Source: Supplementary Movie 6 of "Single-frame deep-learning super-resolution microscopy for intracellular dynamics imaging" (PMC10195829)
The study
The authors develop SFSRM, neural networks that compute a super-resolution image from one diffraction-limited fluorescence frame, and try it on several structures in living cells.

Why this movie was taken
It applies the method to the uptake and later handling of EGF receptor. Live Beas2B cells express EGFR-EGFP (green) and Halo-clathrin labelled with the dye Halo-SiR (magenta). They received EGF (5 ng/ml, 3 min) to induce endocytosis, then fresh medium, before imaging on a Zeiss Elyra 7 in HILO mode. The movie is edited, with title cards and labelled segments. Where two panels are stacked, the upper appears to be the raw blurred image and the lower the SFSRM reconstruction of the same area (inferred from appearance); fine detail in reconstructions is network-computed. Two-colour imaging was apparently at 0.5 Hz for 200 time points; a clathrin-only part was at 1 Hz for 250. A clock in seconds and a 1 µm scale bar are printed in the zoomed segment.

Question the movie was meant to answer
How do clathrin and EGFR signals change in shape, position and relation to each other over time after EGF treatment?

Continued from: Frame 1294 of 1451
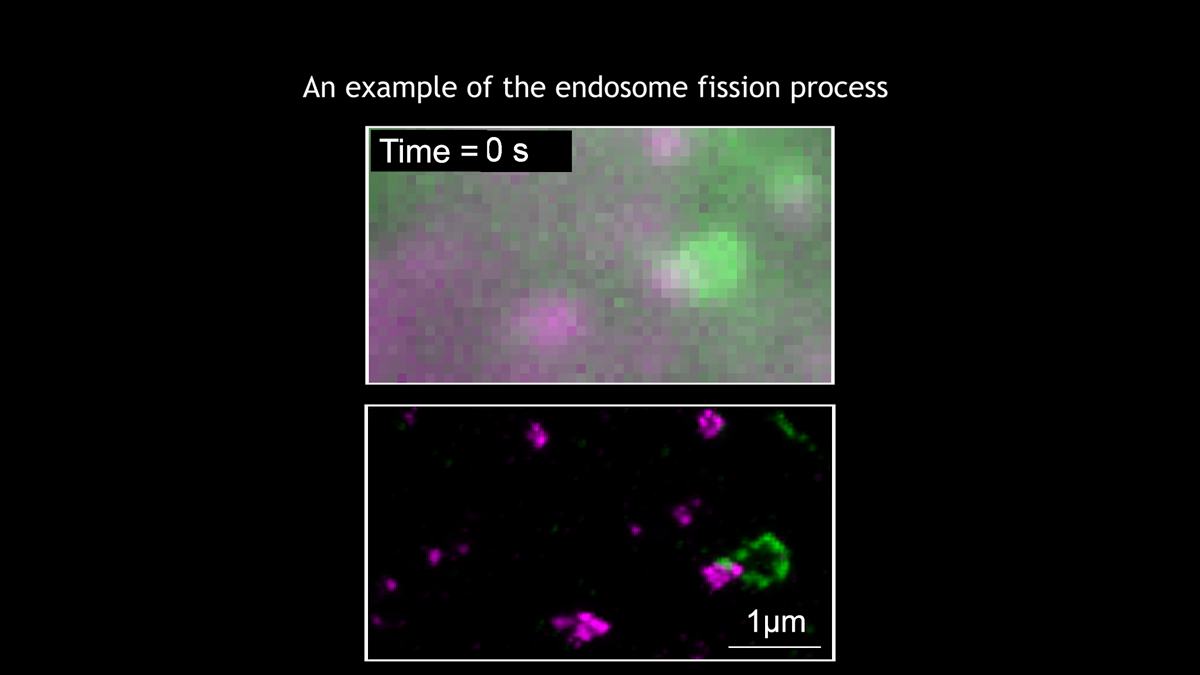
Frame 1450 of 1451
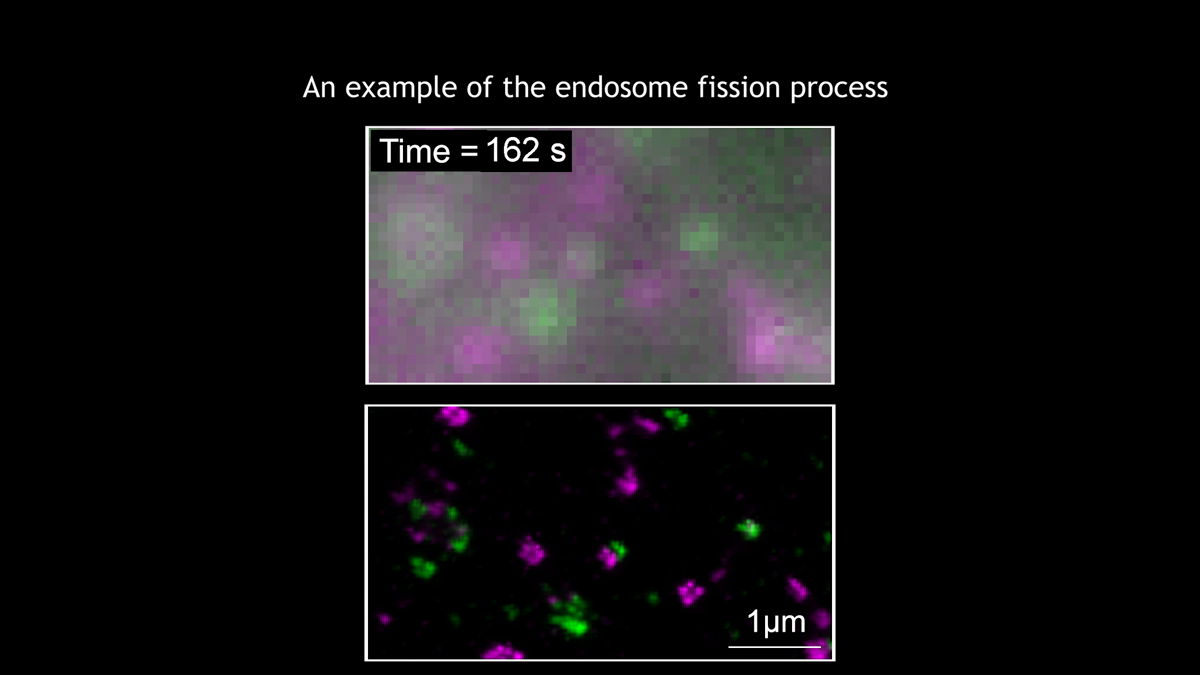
The cell probably divides the receptor-bearing endosome into two bodies that each keep EGFR and then separate. It first carries the endosome over a micrometre by 28 s, while its clathrin changes side, probably as it rotates or recruits more coat. The body is stretched by 100 s and drawn into a chain of EGFR by 118 s; at 122–124 s two bodies are distinct in the blurred image too, and they lie about 1.1 µm apart at 134 s and 1.7 µm at 162 s. This meets the test I set, and is the parting already seen in the wide field. Stretching before separation suggests opposing motor pull on a thinning neck, perhaps cut by dynamin with actin, none of which is labelled. A small EGFR spot that stays close by until about 106 s means that partners touching and parting cannot be wholly excluded.

Clathrin sits part-way along the stretched body at 108–118 s, near where it parts, and then goes with the compact daughter. It could have marked the exit site, though it may simply have coated the membrane that became that daughter. A small piece of EGFR also reaches a clathrin spot beyond the outer body at 122–124 s and is hardly visible there by 130 s.

The broader daughter keeps patchy clathrin around it. The compact one keeps clathrin alongside through 150 s but has little at 162 s, so its coat was probably shed or left behind.

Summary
EGF-activated receptor enters Beas2B cells partly through clathrin-coated pits, then travels in endosomes that sort it for recycling or degradation; this pathway is known from other work. The clathrin-only segments, a wide view and an enlargement of the same recording, show pits holding position while coats are gained and lost independently. One ringed coat faded from about 95 s and was gone by 108 s, while another grew within half a micrometre of it.

In the two-colour segment, EGFR already occupied endosomes at 0 s while remaining along marginal folds through 398 s. Endosomes moved in stop-and-go runs and some carried lateral clathrin. One sent out a probable EGFR tubule, seen from 134 s and gone by 148 s. Two endosomes met by about 130 s and probably fused, forming one ring around 188 s, although a lobe remained until about 248 s. By 322 s clathrin surrounded a compact EGFR core. Another stretched and probably divided at about 136–138 s of the same recording (122–124 s on its own clip's clock). The fusion and fission clips are enlargements of the wide field, so each event counts once. Several EGFR-poor clathrin rods appeared late, perhaps flat lattices or tubules.

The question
The movie answers this partly. Clathrin assembles and disappears at sites that are fixed over two minutes in one recording (frames 142–445) but drift slowly inward in the other (frames 679–979), while EGFR bodies travel, reshape, probably fuse (frames 862–1291) and probably divide (frames 664–673 and 1450). Their relation varies: many clathrin spots lack obvious EGFR, some EGFR bodies have little clathrin, and others keep a clathrin patch while moving or lose it (frames 610–1165). Thus overlap often fits endosomal clathrin rather than uptake. No pit was followed from EGFR capture through scission, and there is no untreated comparison, so dependence on EGF is not shown. Bleaching, network-computed detail and scale bars that disagree about 2.5-fold between the clathrin-only views limit late brightness, fine shape and pit size.

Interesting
First, clathrin changed from a one-sided patch to a rim around an EGFR core after the probable fusion (212–322 s). Receptor may be moving into intraluminal vesicles. Confidence is low to moderate, since it is one endosome among nearby coats. Hrs labelling, ESCRT depletion and correlative electron microscopy would test this.

Second, clathrin spots drifted inward from the margins at roughly 4–6 nm/s in the outer regions, in directions that differed between regions. Centripetal flow of the cortex or membrane may carry pits inward beneath ruffling folds. Confidence in the drift is fairly high, in its cause low. Beads fixed to the glass, labelled actin and unstimulated cells would show whether it is cortical flow and whether EGF matters.

Third, endosomes gained and lost clathrin while keeping EGFR: one parted from its clathrin before the meeting that led to fusion, one lost it by 350 s before a roughly 3 µm run, and the compact fission product lost it after separating. Coat release might permit transport, but another endosome travelled with clathrin, and in other cells endosomal clathrin comes in waves with ESCRTs (PMC6062606), so confidence in a link to travel is low. Tracking many endosomes with Hrs and microtubules labelled, then acutely blocking Hsc70, would test it.

